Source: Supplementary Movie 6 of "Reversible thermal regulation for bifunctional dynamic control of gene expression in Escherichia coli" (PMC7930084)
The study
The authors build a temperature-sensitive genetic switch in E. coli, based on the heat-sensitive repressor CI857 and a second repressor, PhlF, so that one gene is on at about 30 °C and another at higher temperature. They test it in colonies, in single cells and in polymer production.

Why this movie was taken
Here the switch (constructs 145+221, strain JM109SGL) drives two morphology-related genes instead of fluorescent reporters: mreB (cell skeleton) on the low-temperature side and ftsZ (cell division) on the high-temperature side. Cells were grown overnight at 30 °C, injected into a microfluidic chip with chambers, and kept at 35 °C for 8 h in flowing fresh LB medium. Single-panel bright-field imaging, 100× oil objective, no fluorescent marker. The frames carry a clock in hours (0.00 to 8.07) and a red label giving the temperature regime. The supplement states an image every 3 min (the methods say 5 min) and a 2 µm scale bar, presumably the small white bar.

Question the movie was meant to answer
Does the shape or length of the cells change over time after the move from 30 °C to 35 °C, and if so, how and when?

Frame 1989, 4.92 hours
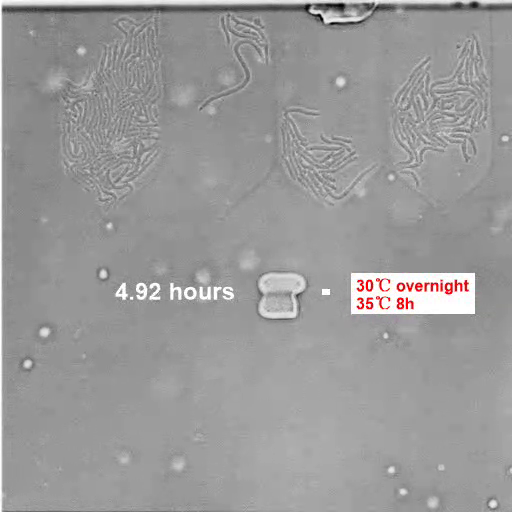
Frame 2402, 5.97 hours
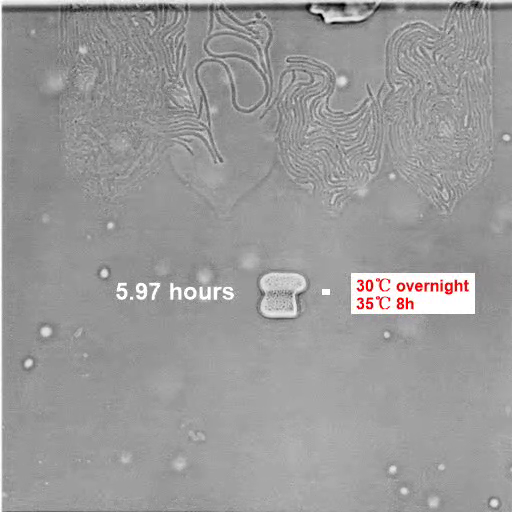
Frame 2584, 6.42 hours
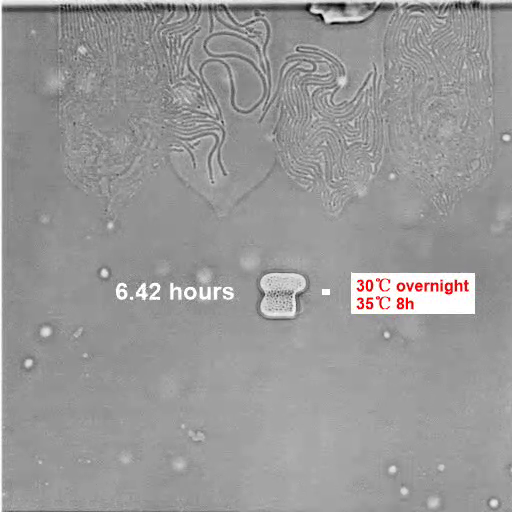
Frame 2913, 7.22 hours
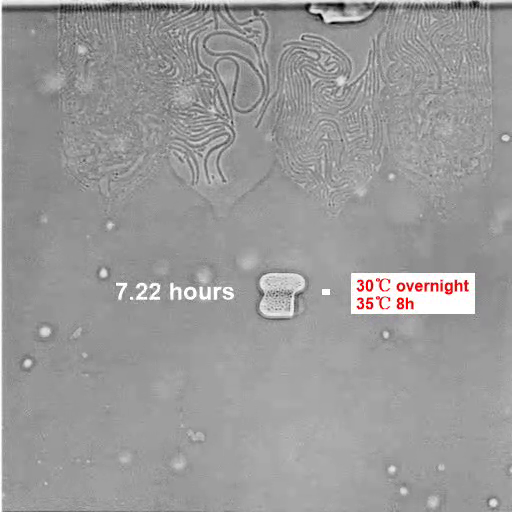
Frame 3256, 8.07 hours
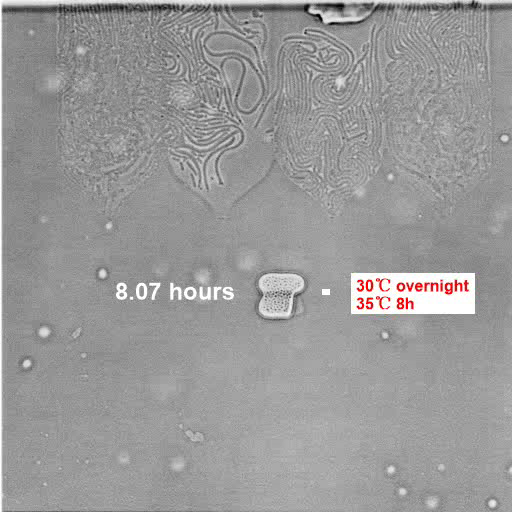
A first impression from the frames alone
Expansion slows in several chambers at almost the same clock time, including where open space remains. Seen: filaments lengthen and colonies spread quickly up to about 5.97–6.2 h. After that the serpentine loops, the invaders' tips and the third chamber's edge barely move, although the second chamber still has open space. Inference: contact crowding alone does not predict a near-synchronous slowdown in an uncrowded filament, so a shared cause is likely. Candidates are nutrient or oxygen supply once the chambers fill, a temperature or flow change, or toxicity of division failure reached after a similar number of generations. If intrinsic, it would set a limit on how long this strain can be held at 35 °C. Friction and export from the mouths could still hide growth.

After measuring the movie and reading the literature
Growth in four chambers slows almost at once
In one microscope field of heat-switched E. coli, movement caused by growth fell to about a third to two-fifths in all four chambers at about 6.1 hours, although two still had empty space, while a second field with a matching clock kept moving; the cause was not recorded, and one long free filament had already stopped about 20 minutes earlier.

The cause was not recorded: no flow, pressure or temperature log, no switch-free strain and only one field with the event. What follows separates what is seen from what is inferred.

Seen. E. coli carrying the heat switch grow into filaments in four chambers. Movement falls to about a third to two-fifths in 4 of 4 chambers of this one movie, with the break between 6.10 and 6.15 h in each. In finer tiles, 45 of 61 fall below 0.6 of their earlier speed and 35 of 61 do so at that time; chamber 3 is tight, chamber 2 is not (6 of 13). Two chambers still had space. Drift and frame turnover do not explain it. Slow creep continues, so this is not a complete halt.

The serpentine filament is a separate event. It elongated at 1.29 per hour, then held at 348-362 px from about 5.8 h, some 20 minutes before the wider step and while invaders beside it still advanced. It had just met its own loop and the invaders, so blocking is as likely as failure of that filament. It does not support a shared cause.

Inferred. Movie 7 has a clock equal to within 0.01 h and frame changes correlated at zero lag, so it is probably another position in the same run. There 1 of 43 tiles slows, and one free filament grows from 30 to 234 px between 6.40 and 8.06 h. This argues against chip-wide failure and favours a local change in medium supply, about 0.65. It is not a perfect control: those cells were seeded at 33 C, not 30 C.

Against my reading. Of two jumps first taken as fluidic, the one at 6.65 h coincides with an image shift; only that at 6.80 h stands. Sixteen of 61 tiles do not fall below 0.6, mostly in the two full chambers. One filament group in a sparse Movie 7 chamber stops at about 5.7 h, close to the serpentine, which leaves intrinsic toxicity open for some filaments.

The paper does not report the stop in what I read: Fig. 4d ends at 5 h, and the text describes growth in flowing fresh LB. Nearest known is arrest and recovery of E. coli under chip confinement (PMC5938360); arrest of single long filaments is also known. What is left as new is one instance of near-simultaneous slowing with space remaining. Practical point: frames after about 6.1 h here should not be read as the switch's phenotype without a flow record.

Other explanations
1. Toxicity of FtsZ excess after a set time or number of generations. For: Movie 6 and Movie 7 cells have different seed histories, so Movie 6 could fail first; a filament group in Movie 7's sparse chamber stops at about 5.7 h and later shows dark segments, close to the serpentine's 5.8 h, which weakens my earlier argument that arrests are staggered; the reviewer response says 37 C cells were harmed, probably by ftsZ. Against: 4 of 4 chambers of separate founders in one image interval; most of Movie 7 continues. About 0.15 for the step, 0.5 for the serpentine.
2. Chip-wide temperature or focus failure. Against: Movie 7 unaffected, no sharpness loss. About 0.05; higher if Movie 7 was a separate run.
3. Crowding, friction or pressure. For: near-zero elongation under pressure is documented; 13 of the 16 tiles that do not drop lie in the two full chambers, so crowding alters part of the signal. Against: open space in c2 and c3, and c3 breaks most sharply. About 0.08 for the step; live for the serpentine.
4. Gradual depletion by packed cells with flow intact. Against: near-mouth and deep cells slow together. About 0.05.
5. Splice, repeated images or a changed interval. Against: turnover unchanged, kymographs keep updating. About 0.02.

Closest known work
PMC5938360 (opened at passages), nearest: E. coli in mother-machine channels slow to almost zero elongation under pressure and resume within minutes of release; nutrient shielding is analysed. Same: chip-imposed arrest. New here: near-simultaneous slowing in four chambers, two partly empty, with no cause recorded.
PMC9233674 (opened at passages): many infection-derived filaments initially over 50 um do not elongate further on LB agarose, others elongate then lyse. Same: single long filaments stop. Differs: UPEC, no FtsZ excess; here growth to about 89 um is followed up to the stop.
PMC5061873 (opened at passages): FtsZ-deprived filaments grow for at least six mass doublings and lose viability. Differs: depletion, bulk culture. It counts against division block alone stopping growth quickly.
PMC5481542 (opened at passages): simulated uptake in monolayer chambers. Differs: modelling.
PMC13059767 (abstract only): slower flow gives depletion gradients. Principle of the leading explanation.

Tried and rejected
Texture occupancy was dominated by compression noise. Automatic edge trackers for c3 and the c2 bundle jumped ridges and are not used; the kymograph is. Dark-focus counts rose in c2 through and after the stop but also in growing Movie 7 c3, so they are no arrest marker. The first serpentine trace had wrong inner ends and was redone. The 6.65 h jump was dropped because the image itself shifted. Extent of the Movie 7 group is automatic and includes touching neighbours; it falls later as the group breaks into segments. One run returned nothing and was repeated in two parts. Movie 8 was used only qualitatively.

